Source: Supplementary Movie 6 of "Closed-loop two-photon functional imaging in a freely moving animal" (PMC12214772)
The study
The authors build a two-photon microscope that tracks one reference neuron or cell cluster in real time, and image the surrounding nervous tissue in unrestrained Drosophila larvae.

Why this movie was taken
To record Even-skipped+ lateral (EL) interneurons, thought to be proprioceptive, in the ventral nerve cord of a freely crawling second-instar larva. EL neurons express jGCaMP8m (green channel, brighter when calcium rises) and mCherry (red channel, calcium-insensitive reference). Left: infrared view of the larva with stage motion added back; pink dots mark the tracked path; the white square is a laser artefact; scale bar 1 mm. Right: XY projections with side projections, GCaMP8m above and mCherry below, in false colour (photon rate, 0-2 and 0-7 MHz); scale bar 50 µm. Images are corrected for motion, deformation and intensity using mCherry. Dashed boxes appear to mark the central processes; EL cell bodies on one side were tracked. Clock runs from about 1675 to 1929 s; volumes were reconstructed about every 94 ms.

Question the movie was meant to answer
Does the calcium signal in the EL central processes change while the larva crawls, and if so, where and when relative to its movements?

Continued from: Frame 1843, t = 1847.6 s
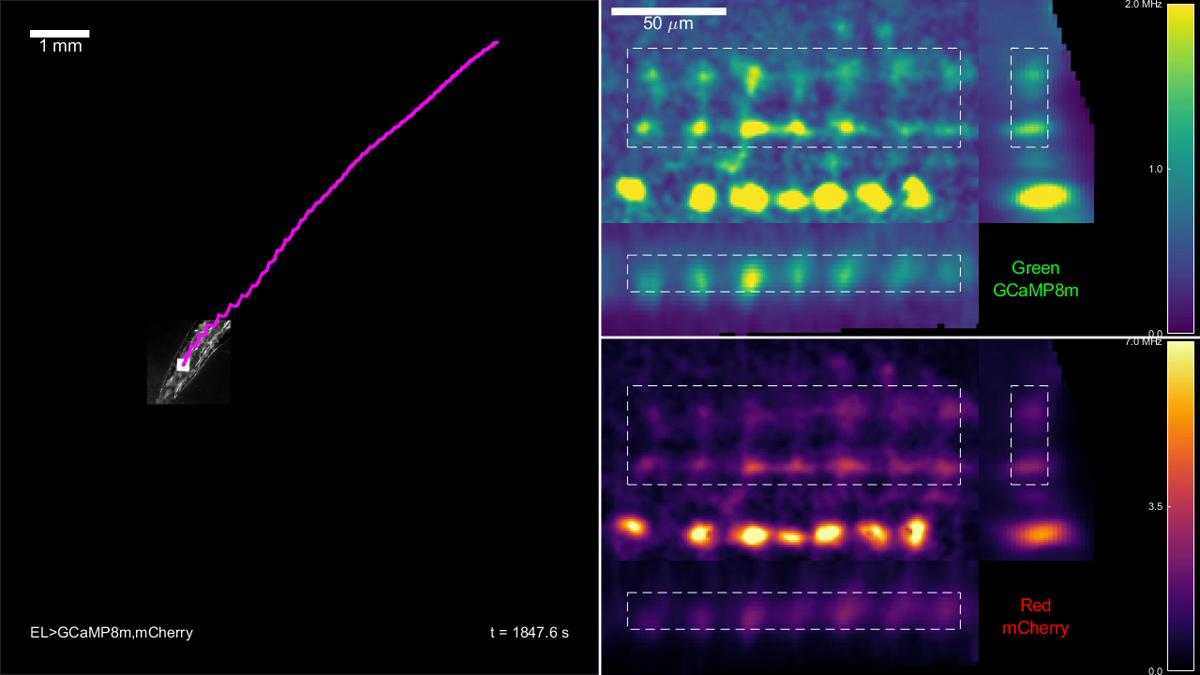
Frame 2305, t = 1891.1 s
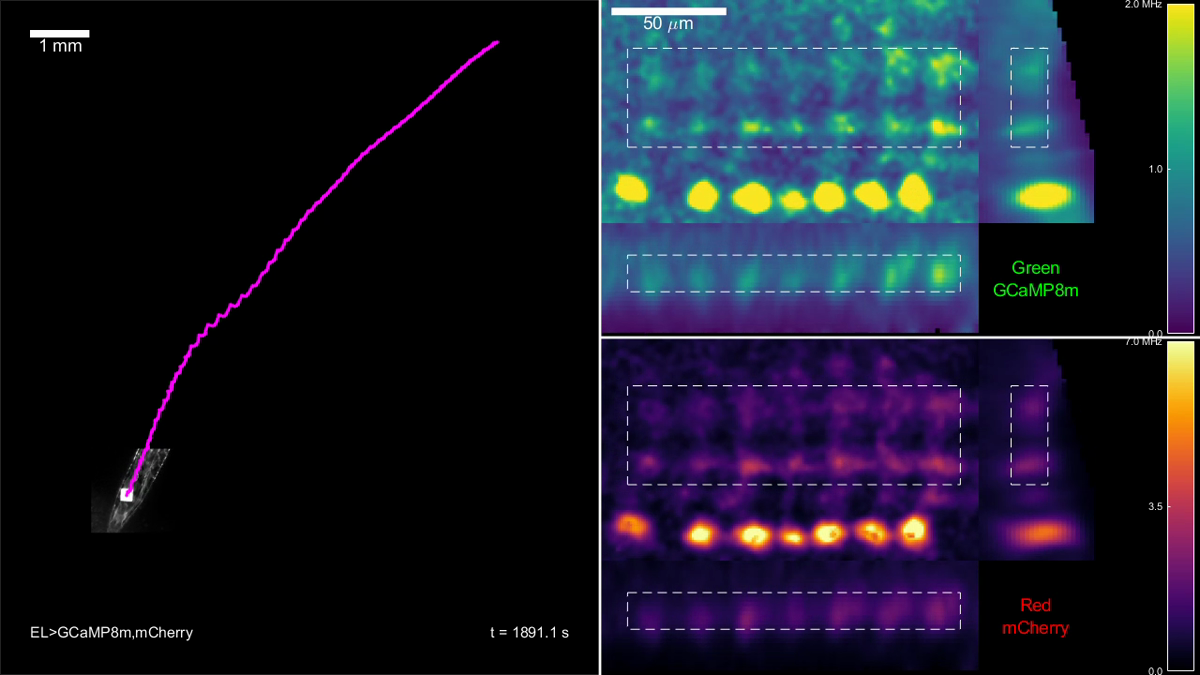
The EL population is still recruited from posterior to anterior, so the rhythm has neither reversed nor visibly run down. Thirteen waves passed since 1847.6 s. One gap stretched to 5.4 s: near 1858.8 s the larva pulled its head in, the cord slid back about 0.05 mm, and the sixth and seventh segments stayed bright until a new wave started posteriorly. The waves then settled to about 2.5 s apart. In the latest one, the seventh segment peaks near 1888.8 s, activity ebbs, then the second and third segments rise by 1889.7 s, the fifth by 1890.7 s, and the sixth and seventh by 1891.1 s in both tracts. mCherry has no matching sequence.

The larva advanced about 2.4 mm, down from about 4 mm in the preceding interval, with fewer waves and slightly less progress per wave. The third-to-seventh run again takes about 1.4 s. The cord moves slowly while segments two to four are active and shifts forward around late-segment activity, keeping EL phase tied to stride phase.

The sideways scalloping has shrunk but not gone: the cord still swings to the same side once per stride, more narrowly. The swing is probably a regular part of each stride whose size varies with posture or body mechanics.

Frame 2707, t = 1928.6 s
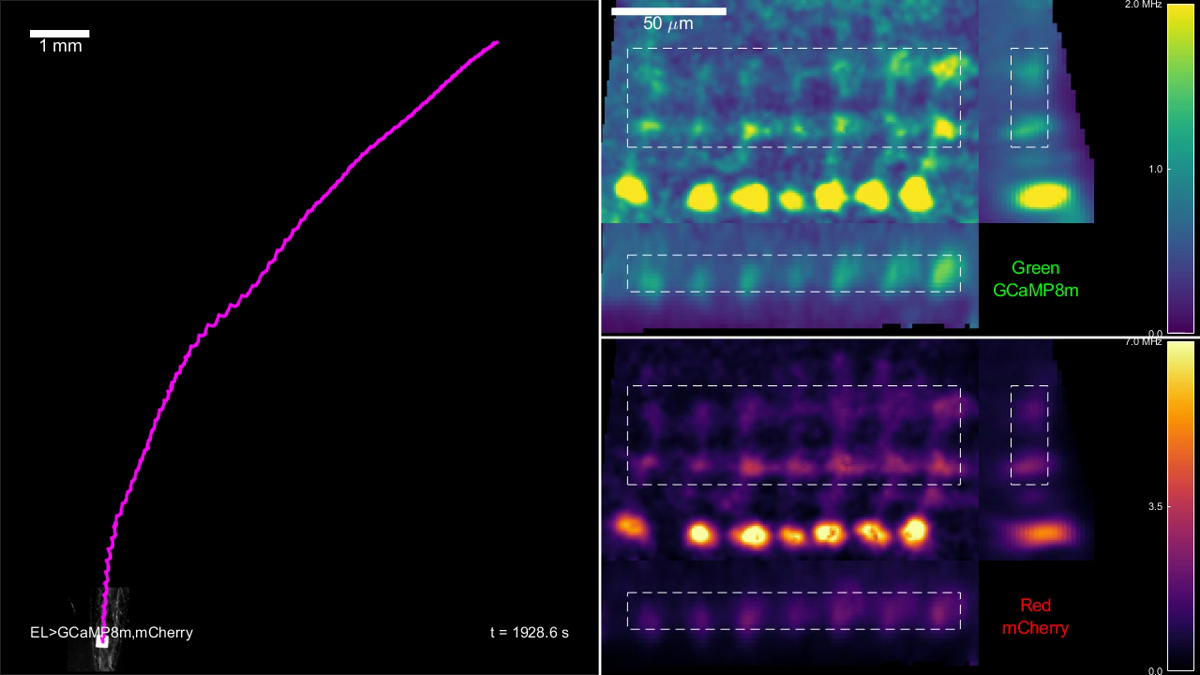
The EL population ends the recording much as it has run throughout: a posterior-to-anterior calcium wave accompanies forward crawling. Thirteen waves passed in this interval, 2.0 to 4.1 s apart. After the seventh segment fades from 1925.8 s, the second and third brighten by 1926.8 s, the fifth peaks at 1927.7 s with its cross-link and the process toward its cell bodies, and the seventh lights up in both tracts by 1928.6 s. mCherry does not follow this sequence, though it rises slightly at the opposite seventh segment, so part of that last brightening may not be calcium.

Seventh-to-seventh timing is about 2.8 s, longer than the 2.3 s cycle before 1891 s, so stride period varies while recruitment order holds. The cord again shifts mostly as activity reaches the seventh segment.

The larva advanced about 2.5 mm and changed heading slightly, with wider sideways swings again around 1900-1915 s, yet both tracts stay active together. EL calcium is therefore phase-locked to the stride, by proprioceptive feedback, central drive or both; testing which would require manipulating sensory input.

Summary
EL interneurons repeat segmentally along the larval nerve cord, with processes meeting in two longitudinal tracts. As this larva crawled, calcium in those processes rose as a wave, segment after segment in the same order, about 70 times in 254 s. The first starts in the end segment at 1676.0 s and reaches segments three and four by 1677.4 s and five by 1677.9 s. Neighbouring segments overlap, and each fades after the front passes. Both tracts peak together, to within about 0.1 s. Averaged over strides, GCaMP changes by 0.3-0.5 of its median in most segments, against about 0.1 for mCherry, which shows no travelling sequence.

The larva advanced about 12.6 mm head first. Waves came about 6 s apart at first, about 2 s apart between 1820 and 1842 s, and 2.5-3 s apart later. Four times (1681.7, 1697, 1721 and 1858.8 s) it pulled its head in, the cord slid back about 0.05 mm, and the rhythm was delayed. The cord also swings sideways once per stride, most widely after 1825 s. In other work, tail-to-head contraction waves drive forward crawling, so ELs are probably recruited by movement feedback, central motor drive or both.

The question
Yes: EL process calcium changes during crawling, travelling through successive segments with little matching mCherry change. The movie answers this clearly for whether and where: compare 1675.1 s (patchy) with 1677.4 s (segments three and four), 1847.6 s (three, both tracts) and 1928.6 s (seven, although mCherry rises slightly in the opposite tract).

It answers "when" only partly. Forward speed of the cord averages about twice as high when calcium reaches segments six and seven as when segments two to four are active, so calcium follows stride phase. But individual body-wall contractions are not resolved and the tail is out of view, so the lag between a segment's contraction and its EL calcium is unknown, as is whether feedback or motor drive causes it. Anterior-posterior order is inferred from heading. Left and right drive cannot be separated: EL axons cross the midline (PMC8856706), so each tract probably mixes cells of both sides.

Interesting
1. Speed scales with the wave. From the slowest to the fastest spell, wave period fell about threefold, third-to-seventh travel time from about 2.1 to 1.2 s, and progress per wave rose from about 0.1 to 0.24 mm. The time left between waves shrank most, as in other crawling larvae, where the interwave phase varies more than the wave (PMC10409504). This is well supported in one animal, though timing was read at 0.47 s steps; repeat at the full volume rate in more larvae.

2. Calcium reaches cross-links and the process toward the cell bodies, notably at segment three (1677.4 and 1847.6 s), and does so on average across waves with a much smaller mCherry change. This could mean activity throughout the neuron, perhaps spiking, rather than only local synaptic input. The signal is clear, its meaning uncertain; label single ELs, add voltage imaging and use a dimmer cell-body display range.

3. Head withdrawal goes with a different EL pattern. In the first two episodes, segments one to three and six to seven rose nearly together, by about 0.2-0.3 relative to mCherry, instead of in sequence; at 1858.8 s the far segments stayed bright. ELs may report head retraction, which body-wall proprioceptors encode (PMC6624193), or the cord's deformation may be imperfectly corrected. Moderate to low confidence, with four episodes; compare with a GFP control larva withdrawing its head, and image more episodes with the whole body in view.

